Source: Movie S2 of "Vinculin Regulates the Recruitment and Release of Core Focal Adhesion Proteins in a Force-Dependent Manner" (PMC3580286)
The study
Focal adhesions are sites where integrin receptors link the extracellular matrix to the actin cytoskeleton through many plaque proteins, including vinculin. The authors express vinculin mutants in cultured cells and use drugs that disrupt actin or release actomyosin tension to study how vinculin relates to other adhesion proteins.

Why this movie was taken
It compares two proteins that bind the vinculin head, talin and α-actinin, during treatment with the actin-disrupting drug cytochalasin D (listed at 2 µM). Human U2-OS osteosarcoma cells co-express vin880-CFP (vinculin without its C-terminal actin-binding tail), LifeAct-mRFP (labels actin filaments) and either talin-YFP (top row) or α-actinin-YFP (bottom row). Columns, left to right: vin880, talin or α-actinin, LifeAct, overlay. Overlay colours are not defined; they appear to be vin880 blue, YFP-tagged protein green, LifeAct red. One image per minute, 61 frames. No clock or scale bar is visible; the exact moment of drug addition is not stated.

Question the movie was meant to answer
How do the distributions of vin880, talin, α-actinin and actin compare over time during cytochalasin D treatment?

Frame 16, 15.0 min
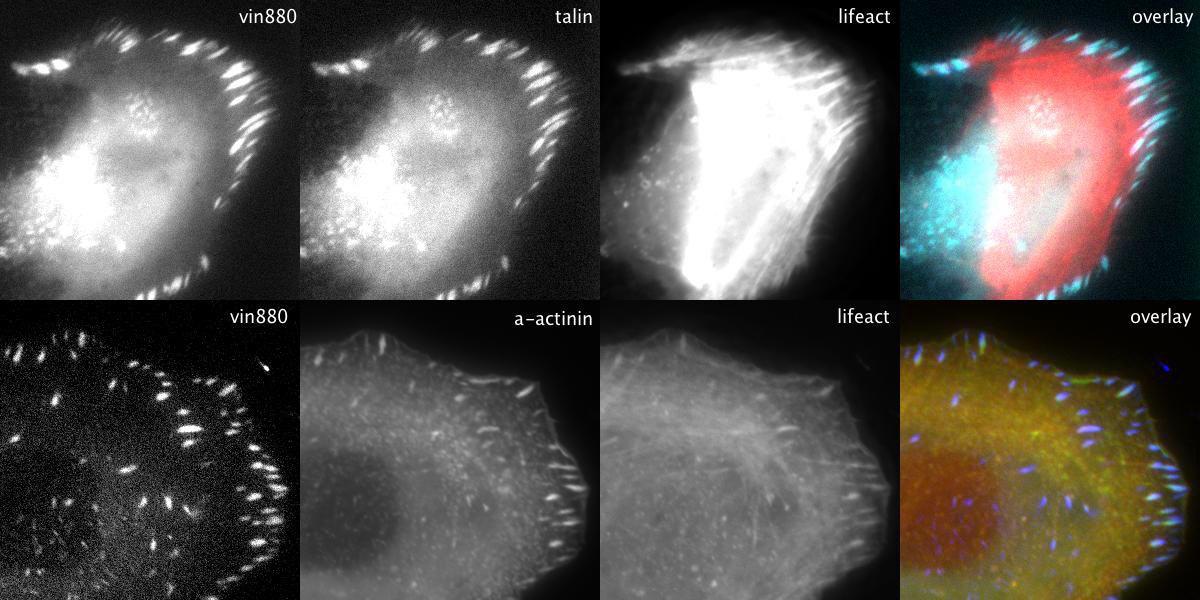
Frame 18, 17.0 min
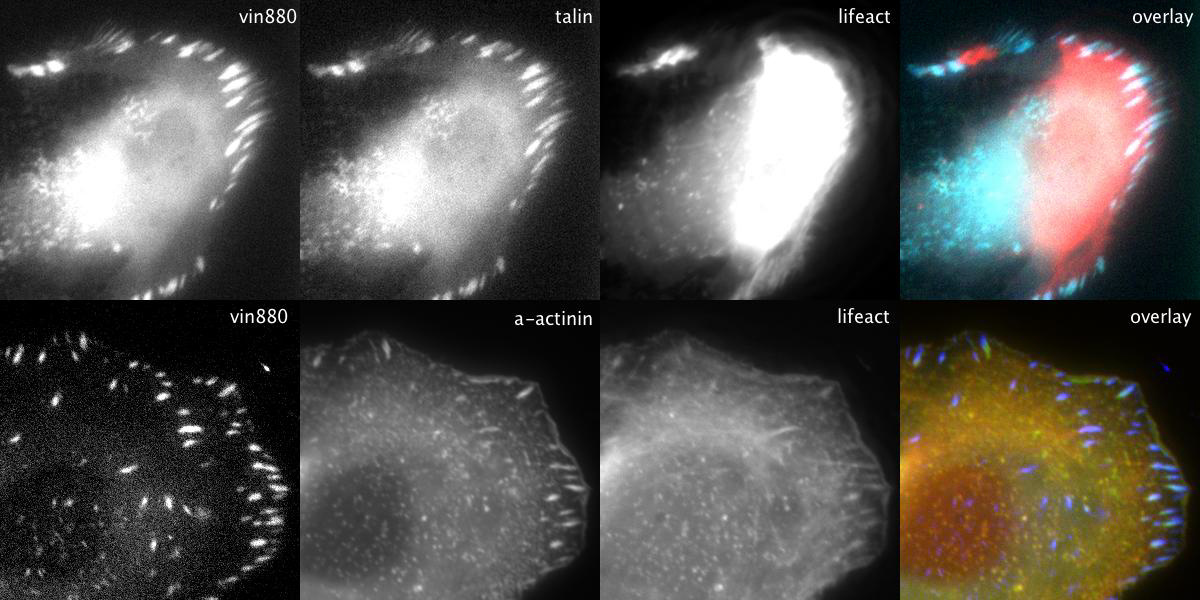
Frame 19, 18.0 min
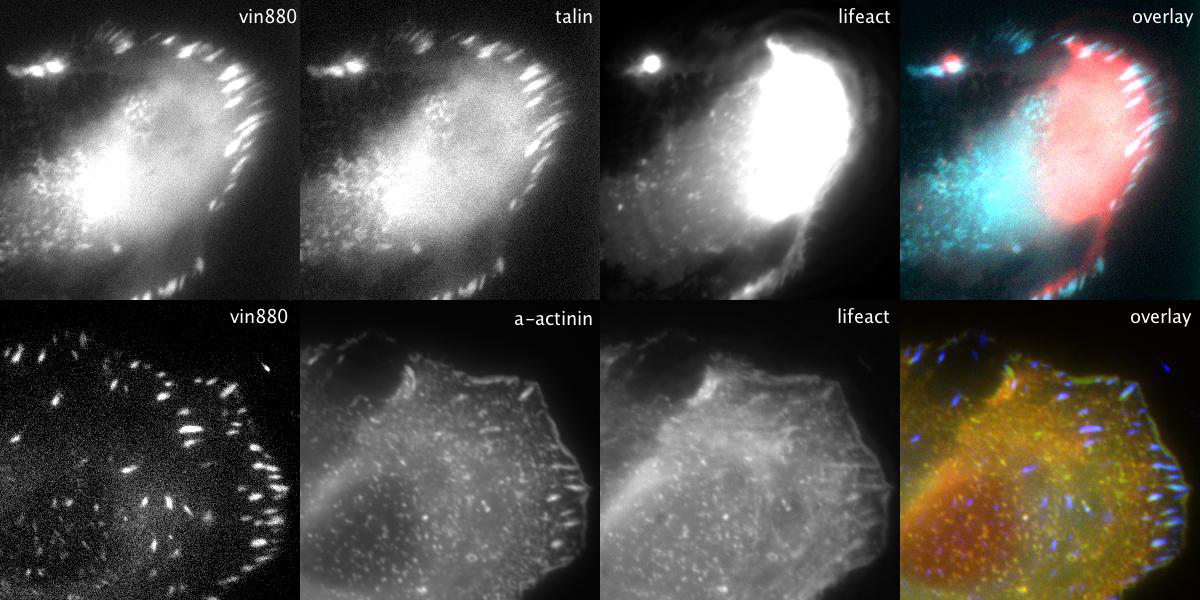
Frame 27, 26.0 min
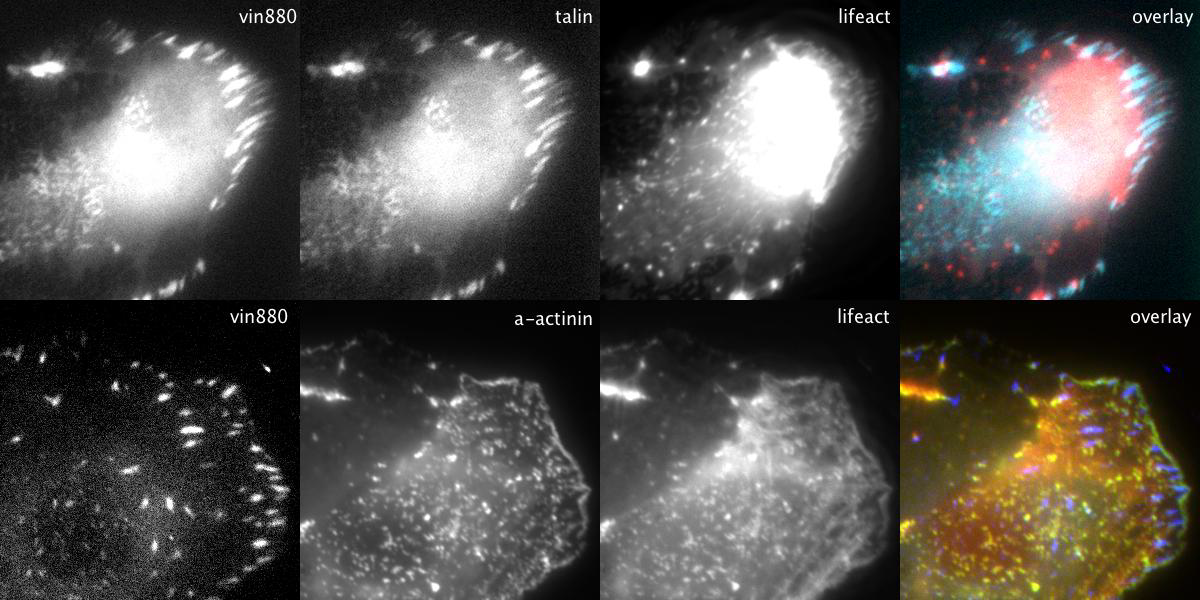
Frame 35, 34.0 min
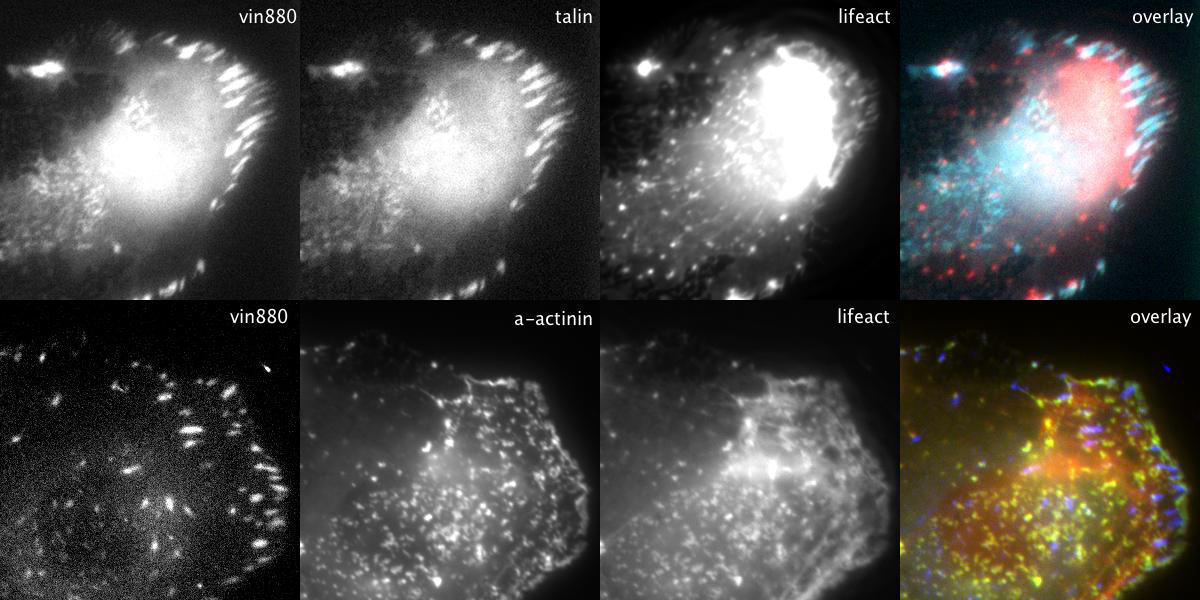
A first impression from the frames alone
An actin bar stretches an adhesion, tears off a vin880 fragment, and the remainder relaxes to a compact shape. Seen: the adhesion is drawn toward the bar at 25–26 min, a vin880 fragment lies between them at 27 min, and the adhesion is compact within about 3 min while the bar withdraws and leaves the field. Inference: this resembles a single-adhesion pull and rupture test. The break lies inside the vin880-containing plaque rather than cleanly at the actin interface, and the plaque behaves partly elastically.

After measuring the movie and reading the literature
Retreating actin rips a piece off an adhesion
In one event in one drug-treated cell, a retreating actin bar drew a tongue of tail-less vinculin out of a stationary adhesion and carried a small piece away; the adhesion became compact again within about three minutes, but whether the rest sprang back or was lost cannot be told.

What is missing comes first: no force, integrin or membrane signal exists for this cell, and talin was imaged only in the other cell. Load, the linking molecule and the layer that failed are therefore inferred. The case is one tear in one cell, among four adhesions examined by eye in its clearing.

Cytochalasin D breaks the actin network into retracting remnants. In the alpha-actinin cell one becomes a bright bar whose tip rests on a vin880 adhesion from frame 21. The adhesion stays put while the bar withdraws. A tongue of vin880 grows out of it from frame 24, and in frame 28 a spot lies clear of it, joined by a faint strand. The spot moves with the bar tip through frames 29-31. The bar speeds up from 2 px/min or less to about 10 as the connection parts, as expected if the adhesion had held it back. So the first reader's observation is right, with one correction: the piece rides at the bar tip rather than midway.

The spot is not light from the bar. A faint neighbour existed until frame 15, but was not seen separately later, and the tongue grew from the main body. The break thus probably lies in vin880-bearing material, although a membrane tube carrying adhesion proteins would look the same.

The claim of partial elasticity is undecided. As the tongue shrank, the original footprint did not clearly regain signal, which argues against recoil; but its frame-30 value and upper-right arm rise slightly, which argues for some. The footprint finally sits 28% lower, yet neighbours in the same clearing fall 17-19% without tearing, and much of the target's drop follows the break. The loss specific to the event is about 10-12%, roughly the size of the piece. Compaction may be lost tongue, recoil or both.

Other adhesions do not give a rule. One was drawn into a strand that lasted long after its actin faded, then dimmed. One lost its actin strand with no visible vin880 piece, and one deformed and faded. Two other movies gave no clear repeat but were poor tests.

The paper calls vin880 and talin stable and shows this cell at 0 and 30 minutes only. The nearest paper opened says retraction fibres often break and leave integrin behind. What remains new is one followed tear involving vinculin without its own actin-binding tail; another link, perhaps talin or endogenous vinculin, would have to carry the pull.

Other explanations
(a) A separate neighbour was picked up. For: faint spot at about (42,103) in frames 8-15 (thresholded integral 125-585; the fragment gives 606 in frame 28 by the same measure). Against: not detected separately in frames 16-27, peak about 30-60 against 95, and the tongue gained about 3,100 continuous with the body. About 10%; a contribution is possible.
(b) A membrane retraction fibre carrying adhesion proteins, not cohesive failure of the plaque. For: thin strand, geometry. The piece is concentrated vin880 but membrane and integrin could travel with it. About 40% as the physical tether; compatible with the observation; untested.
(c) Elastic recoil explains much of the shape return. About 40%; evidence mixed (see above).
(d) Gradual disassembly, not mechanical tearing, explains the signal drop. For: cleared-patch neighbours fall 17-19% without tearing, one at (17,58) falls from about 13,200 (frame 19) to 4,800 (frame 30), and the target's largest single drop (11,995 to 10,067, frames 30-31) comes after the break. This probably explains most of the 28%, but not the moving spot.
(e) Bleed-through, drift or focus: about 3%. Local out-of-plane lifting that dims tongue or strand cannot be excluded.

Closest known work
Nearest opened: PMC10920918 (passages): states that retraction fibres frequently break off from migrating cells, leaving integrin-bearing footprints. Same: retraction breaks adhesion-bearing connections. Different: those fibres lack canonical adhesion proteins and no piece is followed leaving a vinculin adhesion. Left as new: one followed instance of tail-less vinculin being drawn out with retracting actin under cytochalasin D.
PMC3580286 (source, passages): same cell; stability reported, not tearing.
PMC2684528 (passages): focal adhesions disrupted as the rear retracts; no tear of one plaque in the passages read.
PMC3272802 (passages): turnover via microtubules and integrin internalisation; no mechanical tearing in the passages read.
PMC4686655 (passages; abstract): talin has its own actin-binding sites, a candidate link.
From memory, not tested: older work on integrin ripped off at the rear of migrating fibroblasts; searches did not return it.

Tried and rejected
Bleed-through of the bar (rejected); drift (rejected for frames 18-34).
My first reading, that the adhesion compacted mainly by losing 28% of its vinculin to the tear, is withdrawn: the right controls, adhesions in the same cleared patch, also fall 17-19%, and half the drop comes at frame 31, after the break. The four flat reference adhesions lie under the intact cell and are a weaker control.
The automated survey flipped orientation on round or merged objects and was not used to count events; by its thresholds several other adhesions also showed large swings. The bar-tip detector in a check followed the wrong strand from frame 28 and was replaced in a check.
Talin cell: adhesions stayed with talin matching vin880 by eye, no clear torn piece, so whether talin goes with a piece is untested. mmc2: no clear trailing pieces.
Second adhesion (113,85): body 9.8k (frame 22) to 4.2k (frame 60); strand region 4.4-5.0k (frames 23-26), 6-8k (33-55), back to 4.7k at frame 60, so the strand fades late; it includes a small pre-existing spot, and its values were already high in frames 20-22 (6.5-7.5k).

